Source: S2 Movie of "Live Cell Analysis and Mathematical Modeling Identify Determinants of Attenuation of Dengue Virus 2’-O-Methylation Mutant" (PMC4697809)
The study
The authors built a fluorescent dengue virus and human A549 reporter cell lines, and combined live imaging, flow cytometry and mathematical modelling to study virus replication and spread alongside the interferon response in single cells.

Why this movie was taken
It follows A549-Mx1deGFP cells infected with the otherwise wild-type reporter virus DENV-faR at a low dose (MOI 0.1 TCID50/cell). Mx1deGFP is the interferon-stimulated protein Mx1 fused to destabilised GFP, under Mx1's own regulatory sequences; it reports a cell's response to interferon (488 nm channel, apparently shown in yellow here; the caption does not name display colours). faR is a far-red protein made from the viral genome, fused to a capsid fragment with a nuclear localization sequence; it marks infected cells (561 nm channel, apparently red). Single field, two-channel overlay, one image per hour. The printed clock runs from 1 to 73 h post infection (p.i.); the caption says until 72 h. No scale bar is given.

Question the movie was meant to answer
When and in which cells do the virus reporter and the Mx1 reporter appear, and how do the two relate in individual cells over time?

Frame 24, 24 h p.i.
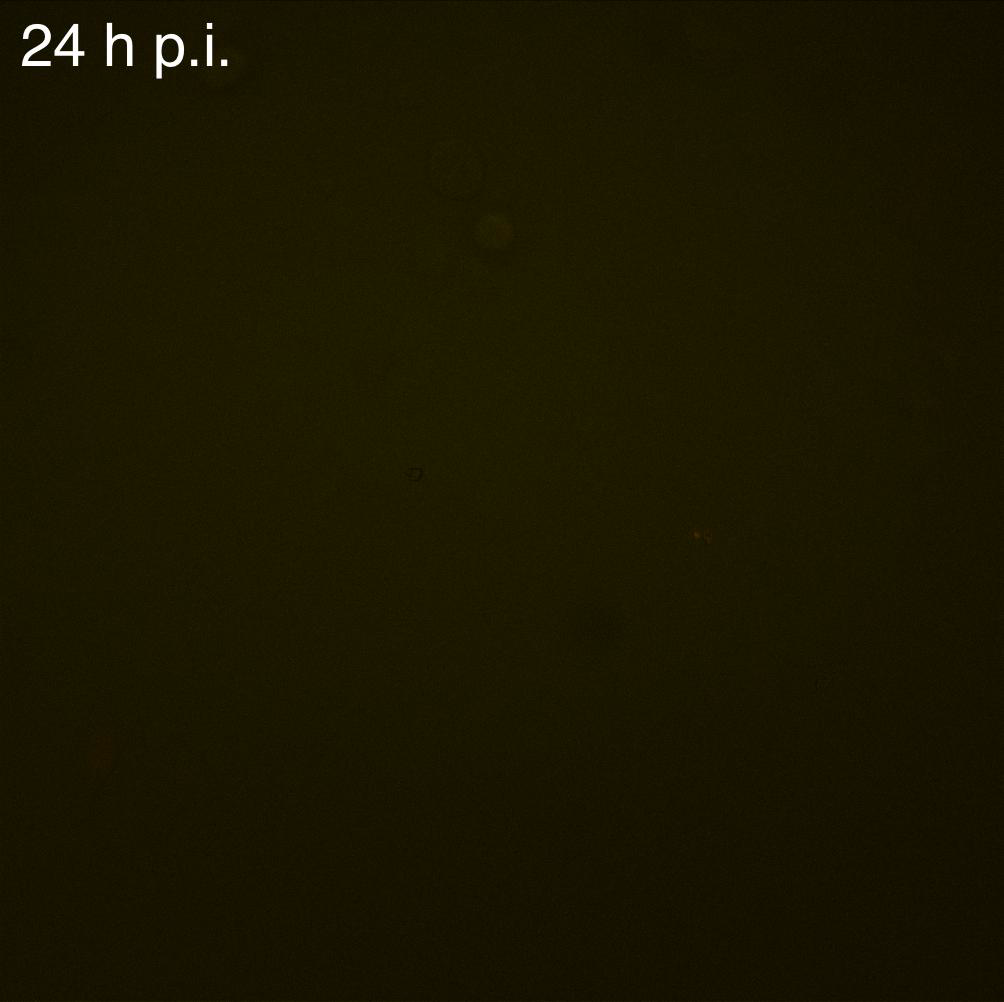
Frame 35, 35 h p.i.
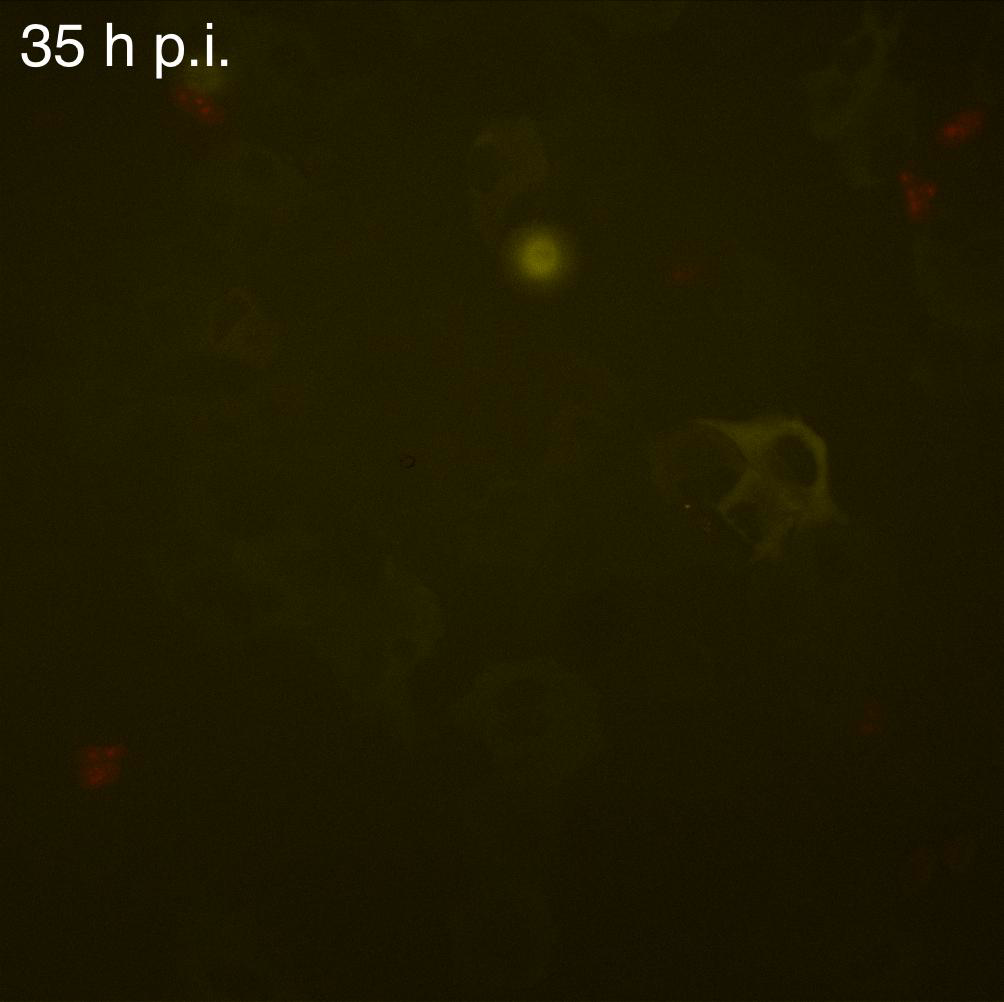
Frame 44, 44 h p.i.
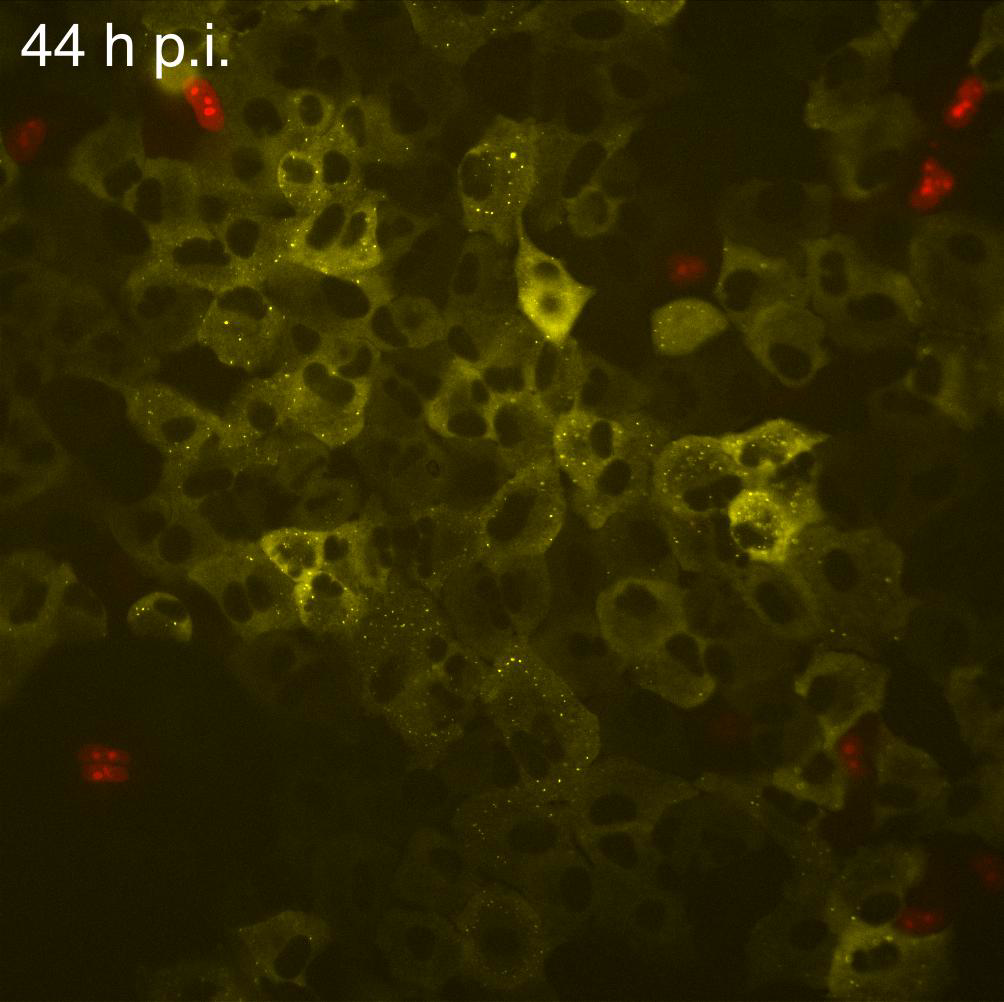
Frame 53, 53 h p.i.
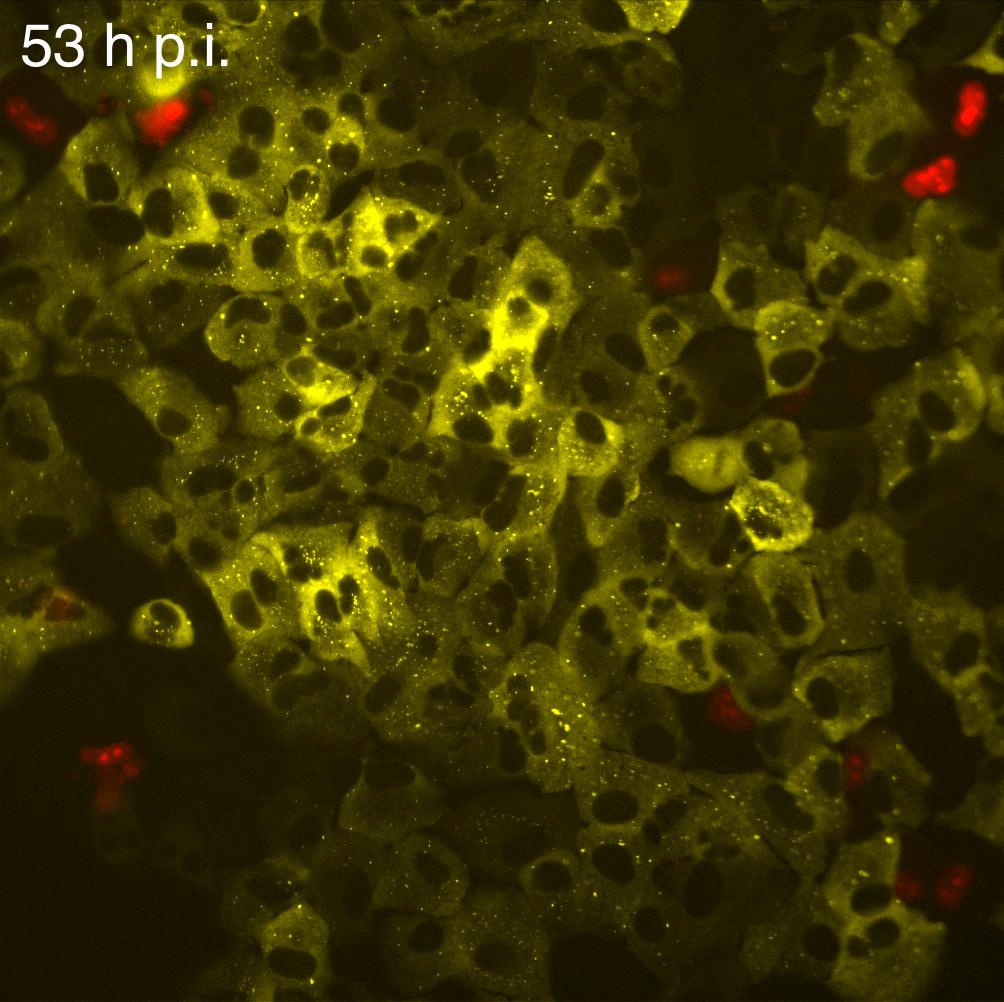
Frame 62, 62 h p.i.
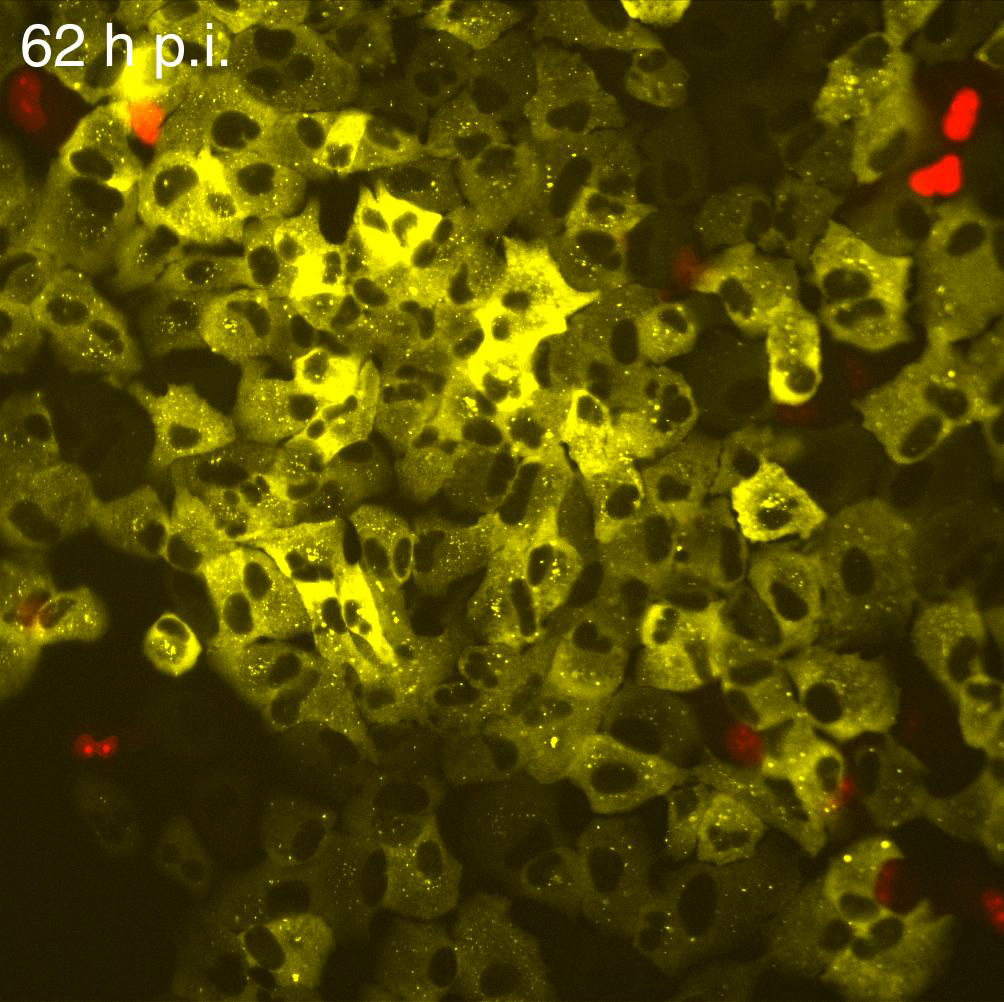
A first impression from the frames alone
Mx1 puncta do not track how much Mx1 a cell contains. Seen: at 40-42 h some of the dimmest, flattest responders already carry many fine cytoplasmic puncta. The much brighter settling cell stays largely smooth at 42-44 h, and still looks mostly diffuse around its nuclei at 46-50 h. Cells of similar brightness also differ widely in puncta number. Inference: if puncta were only concentration-driven condensation or tag-driven aggregation, the brightest cell should condense first. Another cell-specific factor may set the threshold, such as ER or membrane organisation, cell volume, spreading or adhesion, cell-cycle stage, a different interferon-induced partner, or undetected viral RNA or protein. Caution: total brightness is not concentration, and a thick bright cell gives haze that can hide puncta.

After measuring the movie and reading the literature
Antiviral-protein dots mostly follow brightness; one exception
In lung cells answering interferon, dots of an antiviral protein are commoner in brighter cells across one field; a single bright, recently rounded cell has fewer strong dots than equally bright areas, most simply because it is thick, which this movie cannot test.

Human Mx1 (MxA) is made when a cell senses interferon and is known to gather into cytoplasmic condensates in A549 cells. The first reader saw dots in dim flat cells while the brightest early cell looked smooth, and concluded that dots do not follow Mx1 amount.

What cannot be tested here comes first. Brightness per pixel is thickness times concentration; there is no z-stack, no virus-free interferon movie and no second Mx1 movie. No cause is shown.

The dots in dim cells are real: peaks without matching troughs from 40-42 h, nearly absent in equally dim areas of the IFIT1 reporter with the same tag (0.1 against 9.0 per 10,000 pixels), though that movie is compressed and displayed differently.

Across this one field, dots are commoner where Mx1 is brighter. Among 265-316 per-nucleus units per frame, dots were found in 5/66 of the dimmest and 35/66 of the brightest quartile at 42 h, and in 34/79 and 79/79 at 48 h; relative rank correlation 0.41-0.55. So the title is wrong as a general statement. The link is loose: 81/133 brighter-half units have no dot at 42 h, and 9-26 dim-half units per frame exceed the brighter-half median. Part of the absolute trend is detector background, which also rises with brightness in smooth IFIT1 cells.

The bright cell is the reader's better point. I had counted many faint dots in it, but 25 of 44 smooth IFIT1 cores reach its 42 h count, so that argument is withdrawn until 48 h. By tall dots it is poor: 0-1 where equally bright areas of the same frame predict 4-7 at 41-44 h, and 2-3 against 6-11 at 45-50 h, although synthetic dots of 40 grey levels were recovered there. This is one cell followed over time, against a few small areas. Yet it does not have fewer than areas of about half its brightness, nor than the dim cells with which it was contrasted.

The simplest reading, inferred, is thickness: the object was round and hazy until 38 h, so its local Mx1 may be about that of a flatter, half-bright cell. Rounding could also disperse dots: two of two dividing cells viewed look smoother when round and regain large dots, but both keep some. A cell-specific nucleation delay remains possible. Excess scatter seen in tiles at 42-44 h was not clear per nucleus, so support for it is weak.

The paper does not discuss the dots; Fig 5C shows this field at low resolution. Condensates of MxA are published, as is Mx1 pattern not following intensity in the mouse protein. Little is left as new.

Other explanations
1. Cell-specific threshold or nucleation delay (spreading, membranes, partner protein): about 15-20%. For: bright cell puncta-poor in 8/8 frames against equally bright areas; 81/133 brighter-half units without a peak at 42 h; tile scatter. Against: one cell; per-nucleus scatter at or near chance; thickness untested.
2. Rounding or mitosis disperses puncta: about 15%, may act together with thickness. For: 2 of 2 dividing cells viewed look largely smooth when round and daughters show large puncta 1-2 h later. Against: both keep a few puncta while round; haze also rises; not quantified.
3. Undetected virus seeds puncta: under 5%, untested (no RNA stain).
4. Tag aggregation: about 5%. Smooth IFIT1deGFP cells with the same tag speak against; different movie, display and compression.
5. Noise: under 3% for dots in dim cells (no troughs); a serious rival for faint dots in the bright core at 42-46 h (25/44 IFIT1 cores reach its 42 h density).

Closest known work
PMC9655878 (opened by passages), nearest: MxA forms cytoplasmic condensates in A549 cells, endogenous after IFN and GFP-tagged; 60-90% of MxA in condensates. Same protein and cell type. Differs: no per-cell puncta against amount during induction, no virus-driven onset.
PMC7939456 (opened by passages): murine GFP-Mx1; cells with cytoplasmic pattern have similar or lower intensity than those with nuclear bodies, so pattern is not overexpression. Same idea that amount alone does not set organisation; other species and structure.
PMC12248889 (opened by passages): temperature/WNK regulation of GFP-MxA condensates; says MxA does not associate with ER membranes.
PMC6361590 (search abstract only): nucleation and lag in protein aggregation.
Left as new: only a live field-wide description of puncta against brightness during induction, and one unexplained cell. I found no paper plotting this; eight abstract searches of open-access papers.

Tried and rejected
WITHDRAWN: (a) my claim that the bright core has as many or more dots than any other area; smooth IFIT1 cores reach the same counts. (b) Flat flank against thick body contrast (0.15-0.18 against 0.07-0.10): a fixed peak threshold gives higher relative contrast on a dimmer background by construction. (c) Early overdispersion as a firm result: not reproduced clearly in per-nucleus units. Also set aside: relative cutoff alone (penalises bright cells), DoG>8 (too permissive), tile persistence (same puncta persist), frames after 54 h (saturation). First per-nucleus script returned nothing; rerun in a check.

